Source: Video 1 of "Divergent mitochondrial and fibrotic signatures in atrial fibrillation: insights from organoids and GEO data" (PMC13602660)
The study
The authors grow atrial organoids from human induced pluripotent stem cells in Matrigel, expose them for 24 h to fast electrical pacing (FP; 3 Hz, biphasic 5 ms pulses, 10 V) or 1 µM angiotensin II (AngII), and compare them with untreated controls and with public patient gene expression data.

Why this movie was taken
It is a representative recording of organoid contraction for the MUSCLEMOTION analysis. It shows one field in one panel. Which condition (control, FP or AngII) this file shows is not labelled and is unsure. Live transmitted-light video, no fluorescent marker, shown in pseudocolour. The paper says purple means little displacement and yellow/red high activity; however, the area around the organoid is also yellow, so the colours may partly follow image brightness. The methods give 60 frames per second for 30 s; no clock or scale bar is visible in the frames supplied, and playback timing is unsure.

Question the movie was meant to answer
Does the organoid contract, with what rhythm and strength, and how is the motion distributed across it?

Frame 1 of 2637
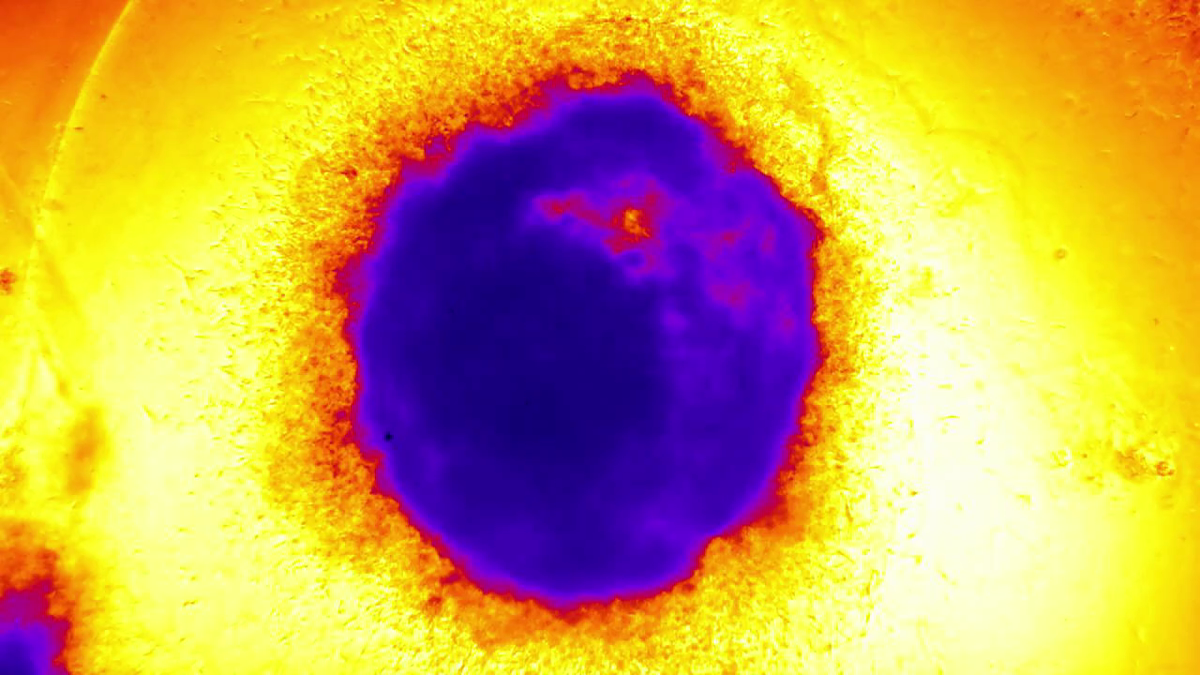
The organoid is a self-organised ball of human iPSC-derived atrial tissue, probably mostly cardiomyocytes with some stromal cells, grown in Matrigel. In such tissue, pacemaker-like cells depolarise spontaneously and gap junctions carry the action potential to their neighbours. In each myocyte, calcium entering through L-type channels triggers ryanodine receptors to release more from the sarcoplasmic reticulum; calcium binds troponin and the sarcomeres shorten, then SERCA and the sodium-calcium exchanger clear it and the cell relaxes. Fast pacing and AngII are used here to push this machinery toward an atrial fibrillation-like state, so beat rhythm, strength and spread are the readout, although this organoid's treatment is unknown.

The organoid is compact and roughly oval, with a core dense enough to block most of the light and a more translucent patch off-centre, which may be thinner tissue or a small cavity. A granular fringe surrounds its uneven border, probably outgrowing or shed cells in the gel, and part of a second dense body lies at the field's edge. Because the cell-free surround also reads high, the colour scale here seems to follow transmitted light, so the low-reading core need not be still. One frame cannot show whether the muscle is relaxed or contracted; the border and translucent patch are the landmarks that should reveal shortening.

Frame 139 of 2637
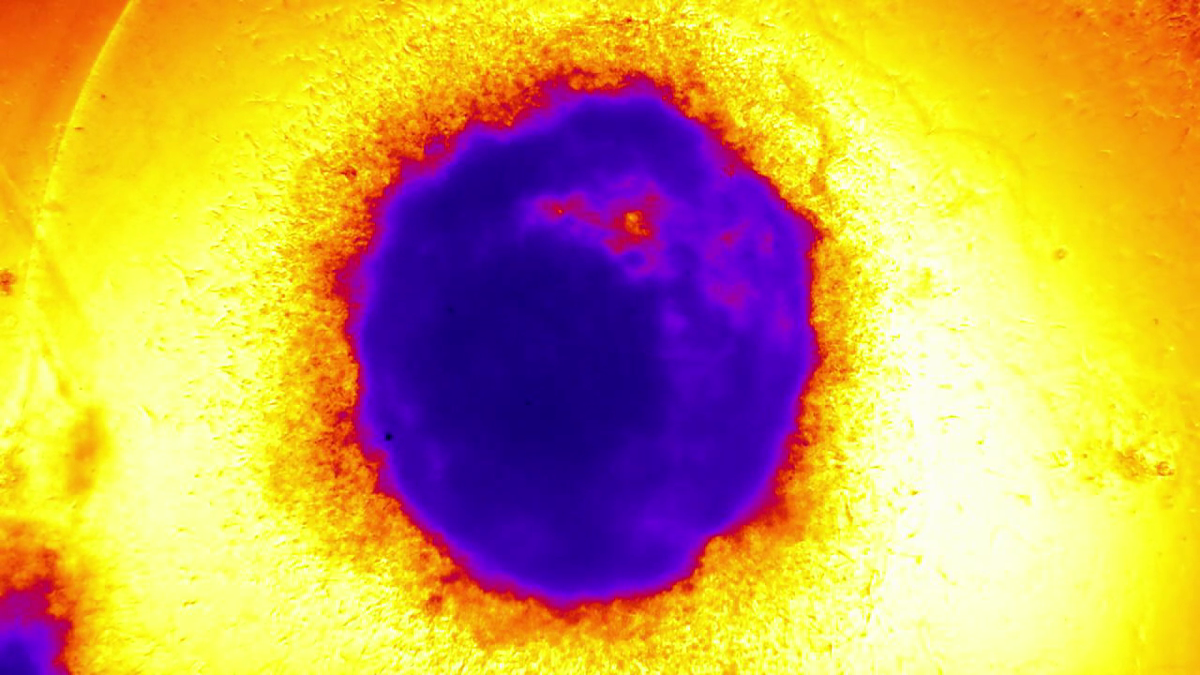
The organoid is beating, but in separate patches of muscle rather than as a whole. As the stretch opens, the far shoulder (the dense wall beyond the narrow end of the translucent patch) is giving up a shortened position; it is relaxed by about frame 21, and the bulged border elsewhere settles inward. The flank, the wall on the translucent side, then draws in by about 0.6% of the organoid's diameter, peaks near frame 31 and is back by about 56. The base corner, under the dense core, makes much smaller inward movements near frames 46 and 96, and the second dense body relaxes from a beat of its own.

Each movement is local and reverses, so it is not drift or focus wander. Each patch probably contains its own pacemaker-like myocytes, with too little gap-junction coupling to recruit the rest. The flank beat lasts about 45 frames, 0.75 s at 60 frames per second. Paced atrial-like engineered tissue peaks in about 80 ms and relaxes in about 120 ms (PMC6294072), so either calcium release and clearance are slow here or playback is slowed. Between beats the large zones rest.

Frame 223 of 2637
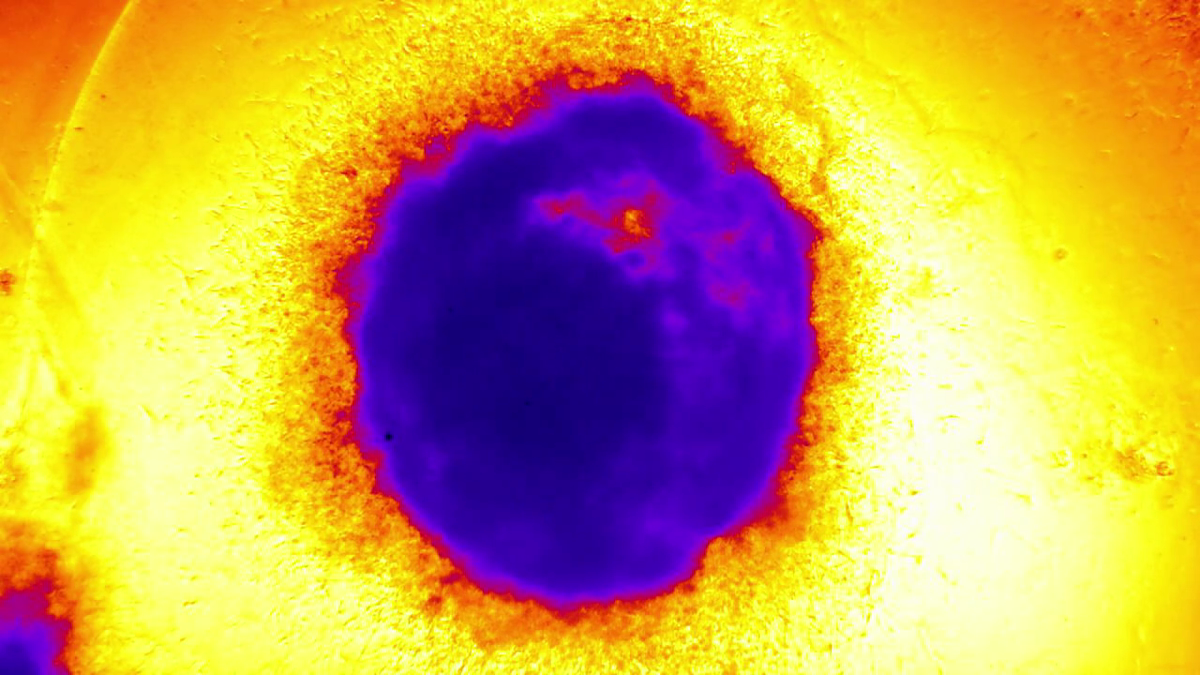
The organoid contracts in sequence round its wall. The base, at the pole opposite the translucent patch, shortens first, pulling its border in by about 1% of the diameter with a peak near frame 191. The flank follows, peaking near frame 206, and as it relaxes the far shoulder and the near shoulder (the wall just above the flank) have begun to shorten by frame 223. The base corner moves in slightly near frames 151 and 201, and the second dense body beats near 156.

Base and flank peak about 15 frames apart, 0.25 s at 60 frames per second. Layers containing iPSC-derived atrial myocytes have been measured conducting at about 0.1 mm per millisecond (PMC13002374), which would cross a millimetre-sized organoid in about 10 ms. A delay this long therefore suggests either an impulse creeping through poorly coupled tissue or two independent pacemakers that happen to fire close together. One sequence cannot tell which. The contraction is real and local, but coordination across the organoid is poor. Motion alone shows neither calcium nor voltage, and the treatment cannot be read from it.

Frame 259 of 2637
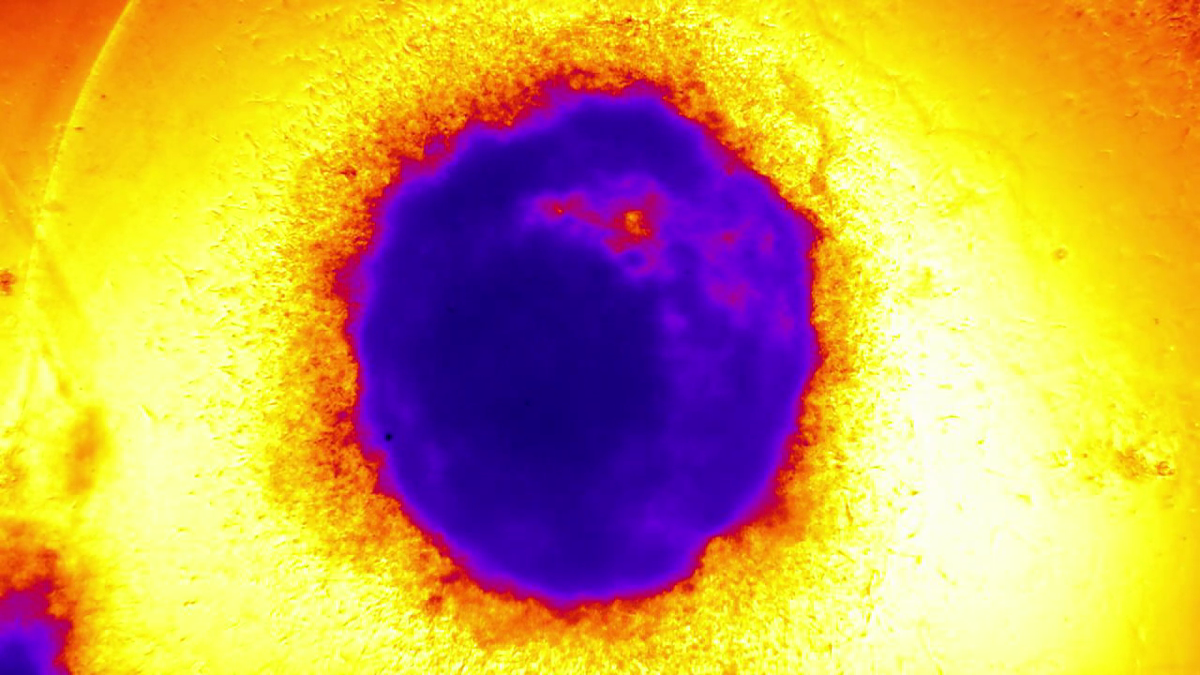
The organoid's far shoulder makes its strongest kind of beat, and the rest of the tissue yields to it. The dense wall there is pulled inward, peaking near frame 231, while the flank, dense side wall and lower border bulge outward by roughly half a percent of the diameter; both reverse by about frame 251. Tissue keeps its volume, so when one region shortens the softer or resting wall must be pushed out. The near shoulder shortens at about the same moment.

The roof, the wall over the translucent patch, then draws inward from about frame 241 and is close to its peak at 259. The slight inward position of the upper border is therefore a local contraction. It peaks about 30 frames after the near shoulder, half a second at 60 frames per second, which could be slow spread along the wall or a separate focus. Each patch probably shortens as calcium engages its cross-bridges and recoils once SERCA and the sodium-calcium exchanger clear it. The timing in seconds is uncertain, as 2,637 frames exceed a 30 s recording at this rate.

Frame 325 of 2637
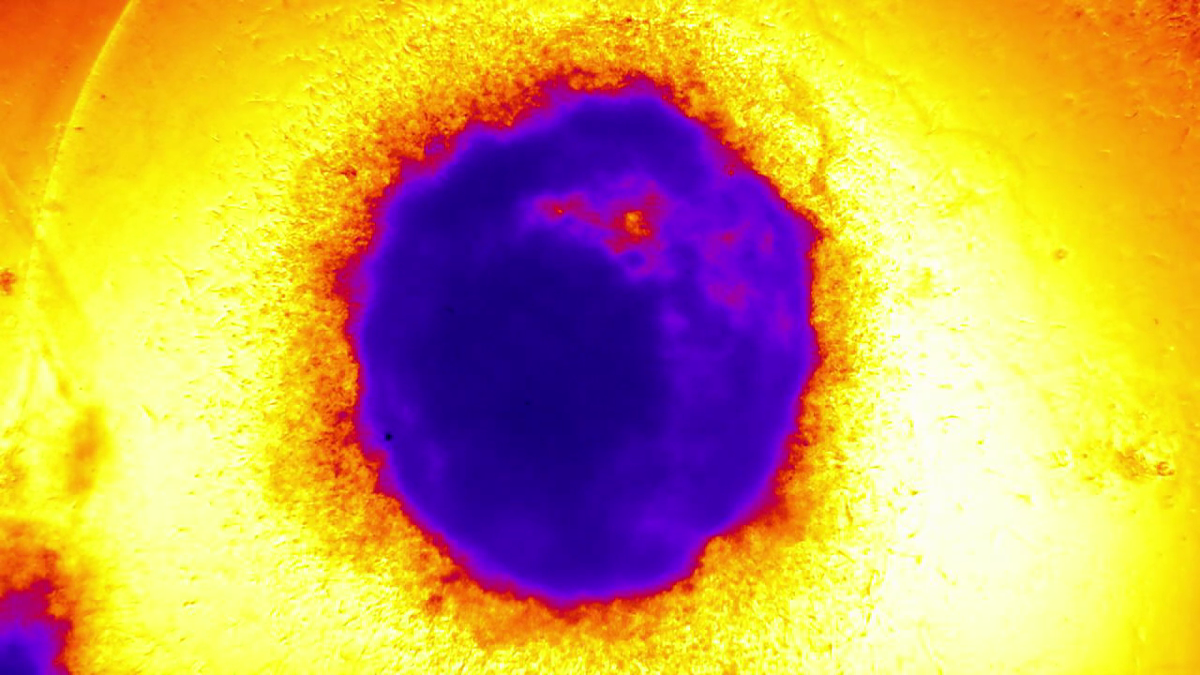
The organoid's roof relaxes and the main contracting zones then rest. The wall over the translucent patch returns outward by about frame 281, completing the local beat whose inward stroke came just before, so a whole twitch with a clear return is now visible. This fits SERCA and the sodium-calcium exchanger lowering calcium, cross-bridges detaching and the stretched tissue recoiling.

The flank, base, both shoulders and roof are then still to frame 325, a shared diastole that reflects chance alignment of separate rhythms or a real pause. The base corner keeps up its small movements, near frames 266 and 321, so one small pacemaking patch continues while its neighbours stay quiet. The second dense body also contracts near frame 316, about 160 frames after its last beat, independently of the organoid. A small focus firing without exciting adjacent muscle would suit weak gap-junction coupling or a source too small to drive the tissue around it, though both are guesses.

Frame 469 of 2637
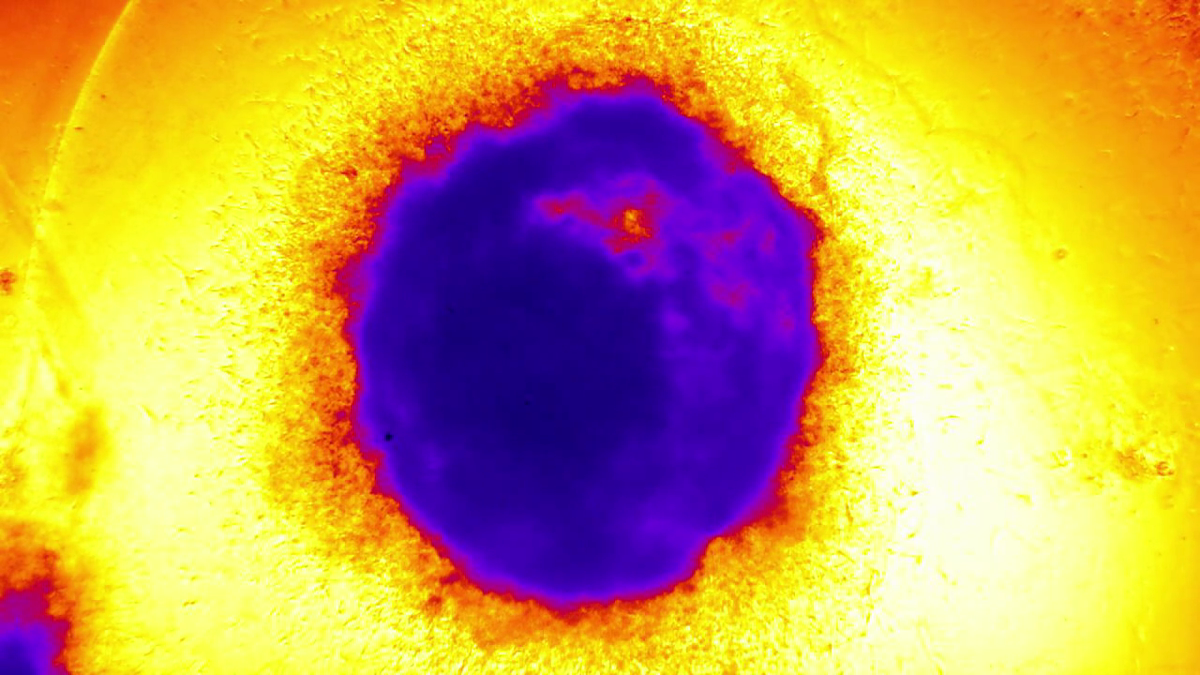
The organoid's separate zones fire one after another. The flank draws in first, peaking near frame 396; the base follows near 421 and the near shoulder near 446. From about frame 451 the far shoulder shortens again and is close to its peak at 469, pushing the flank and most of the border outward. The outward flank at the end is therefore passive bulging, driven by muscle on the other side of the organoid. The second dense body is also shortening at 469.

The flank now leads the base by about 25 frames, whereas last time the base led by 15. A single impulse following a fixed route should keep its order, so these two zones more probably have their own pacemakers. Their spacing supports this: the flank has beaten every 175 to 190 frames, the base after 230. The near shoulder peaks 50 frames after the flank, against 25 before, a variable delay that could mean slow, unreliable conduction between adjacent patches. At 60 frames per second, the flank rate is roughly one beat every 3 s.

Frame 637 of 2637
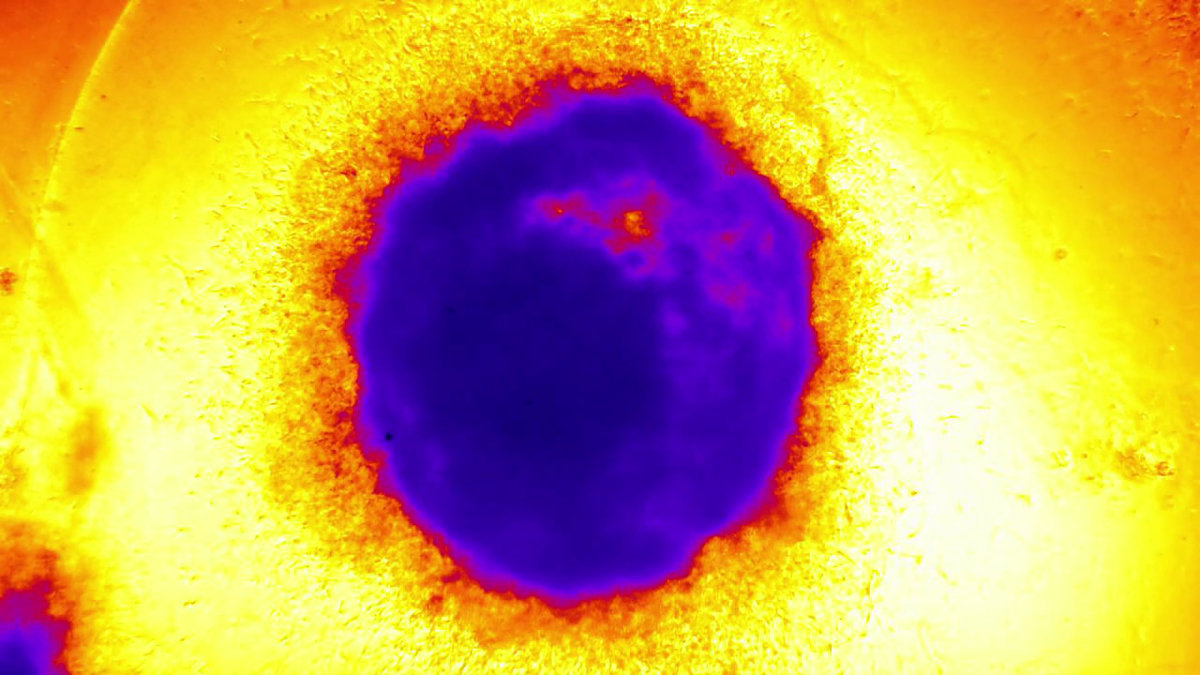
The organoid's far shoulder finishes a beat, and other zones then fire alone. The far shoulder peaks near frame 476 and relaxes by about 496, and the bulged flank and lower border recoil inward with it. The roof draws in during this relaxation, peaks near frame 496 and is back by about 511, some 50 frames after the near shoulder's last peak. The flank then contracts by itself near frame 566 without the near shoulder or roof following, and the base has begun to shorten by 637.

A flank beat with no response next door suggests that excitation does not always pass along this wall. Marginal gap-junction coupling, or neighbouring myocytes still refractory, could block it, although the roof and near shoulder could also have independent pacemakers. The base corner keeps its small rhythm, moving in every 55 to 70 frames, and the second dense body beats near frames 471 and 626, about 155 frames apart. Several clocks are therefore running at once, and none drives the whole organoid.

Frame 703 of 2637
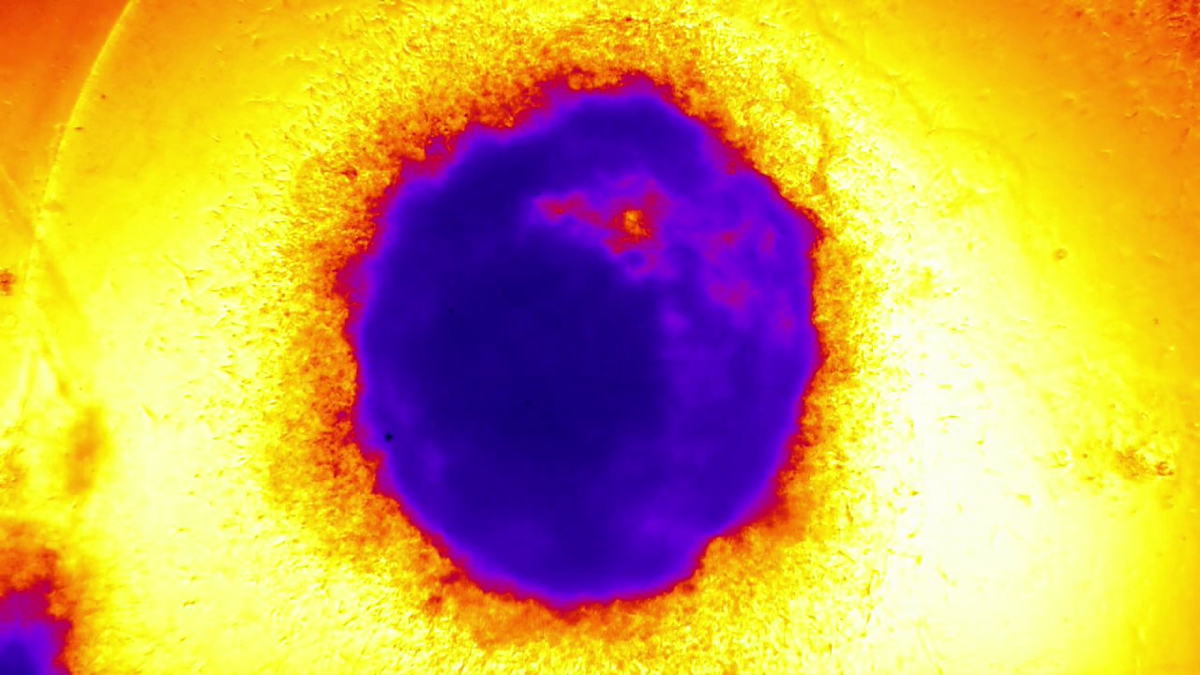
The organoid's base beats, and the far shoulder then starts another contraction. The base border reaches its deepest inward position near frame 646, about 1% of the diameter, and relaxes by about 671. From about frame 686 the far shoulder shortens and is close to its peak at 703, so the flank and lower border bulge outward. That outward wall is passive tissue being displaced, because the muscle drawing inward lies on the other side of the translucent patch.

The base has now beaten at intervals of about 230 and 225 frames, and the far shoulder fires about 230 frames after its previous beat, so each holds a fairly steady pace through this part of the movie. The lag between base and far shoulder has varied from 40 to 60 frames. That could be two pacemakers of similar rate or a slow, incomplete link between them. The second dense body relaxes from its beat early in the interval and then rests, which argues against movement of the whole field.

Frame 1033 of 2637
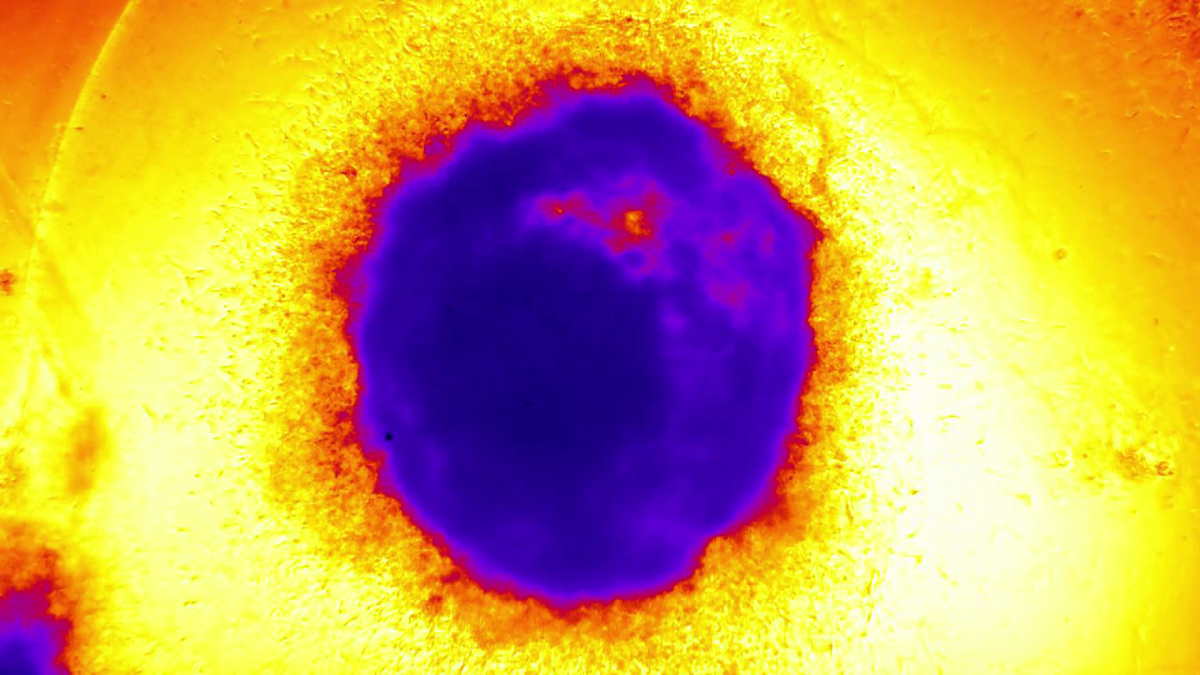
The organoid's far shoulder speeds up. It beats near frames 706, 791, 881 and 976, so its interval drops from about 230 frames to 85 to 95 (roughly 1.5 s at 60 frames per second), and each time the flank and lower border bulge outward and recoil. The other zones do not follow this rate: the flank contracts near frames 736 and 861 and is shortened again at 1033, the base beats once near 881, and the near shoulder and roof fire once each, near 751 and 766. The dense side wall, opposite the flank, shows only faint shortening after some far-shoulder beats.

A focus that accelerates while its surroundings keep their own pace is poorly coupled to them. Its faster rate could come from quicker diastolic depolarisation, or from calcium overload, where calcium leaving through the sodium-calcium exchanger depolarises the cell and triggers extra beats, as described for atrial fibrillation (PMC10525681). Nothing here reports which. The second dense body keeps its own rhythm, beating near frames 786 and 951, and the base corner moves in every 60 to 75 frames.

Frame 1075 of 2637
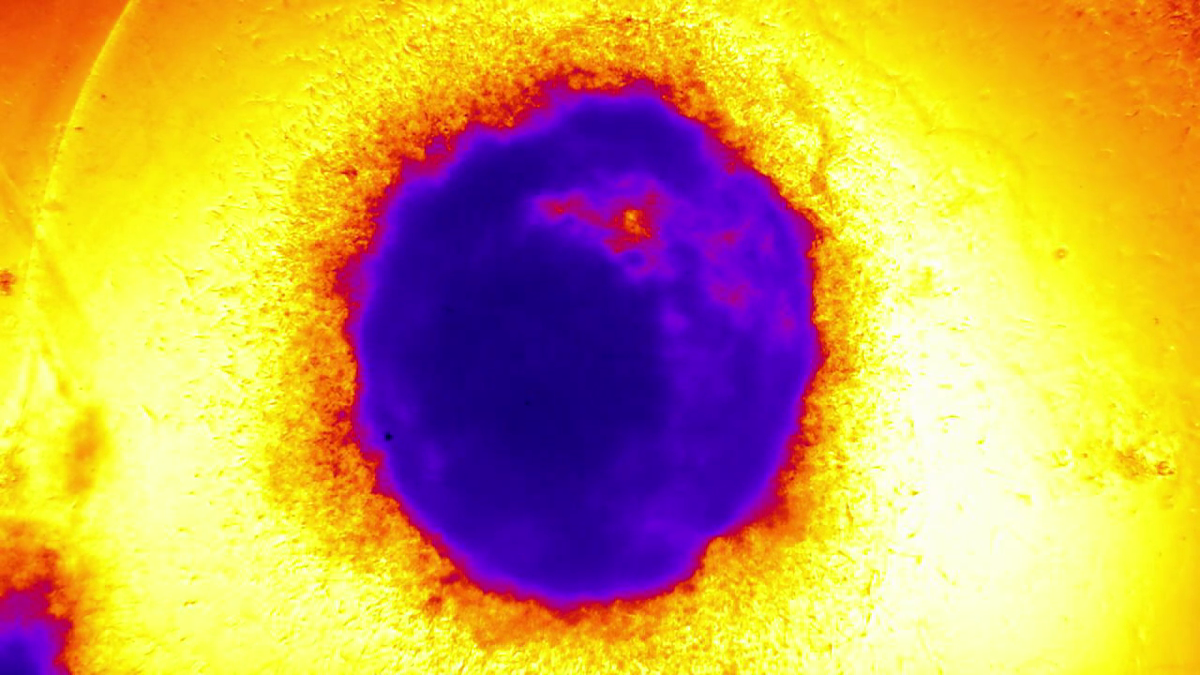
The organoid hands contraction from one zone to the next. The flank, shortened at the start, relaxes outward by about frame 1056. Meanwhile the roof draws in, peaking near frame 1061, and the near shoulder shortens weakly. From about frame 1061 the far shoulder begins its fifth beat of the fast run and is still shortening at 1075, pushing the flank further out.

The flank's outward movement therefore has two parts with different causes: first active tissue relengthening as calcium is cleared, then passive bulging as muscle on the other side of the organoid pulls in. Read alone, this wall would look like one slow movement; read with the others, it shows at least four patches out of step. The near shoulder and roof overlap this time instead of firing in turn, so the delay between them is not fixed. That weakens the idea of one reliable conduction path along this wall and leaves room for separate pacemakers that only partly influence each other.

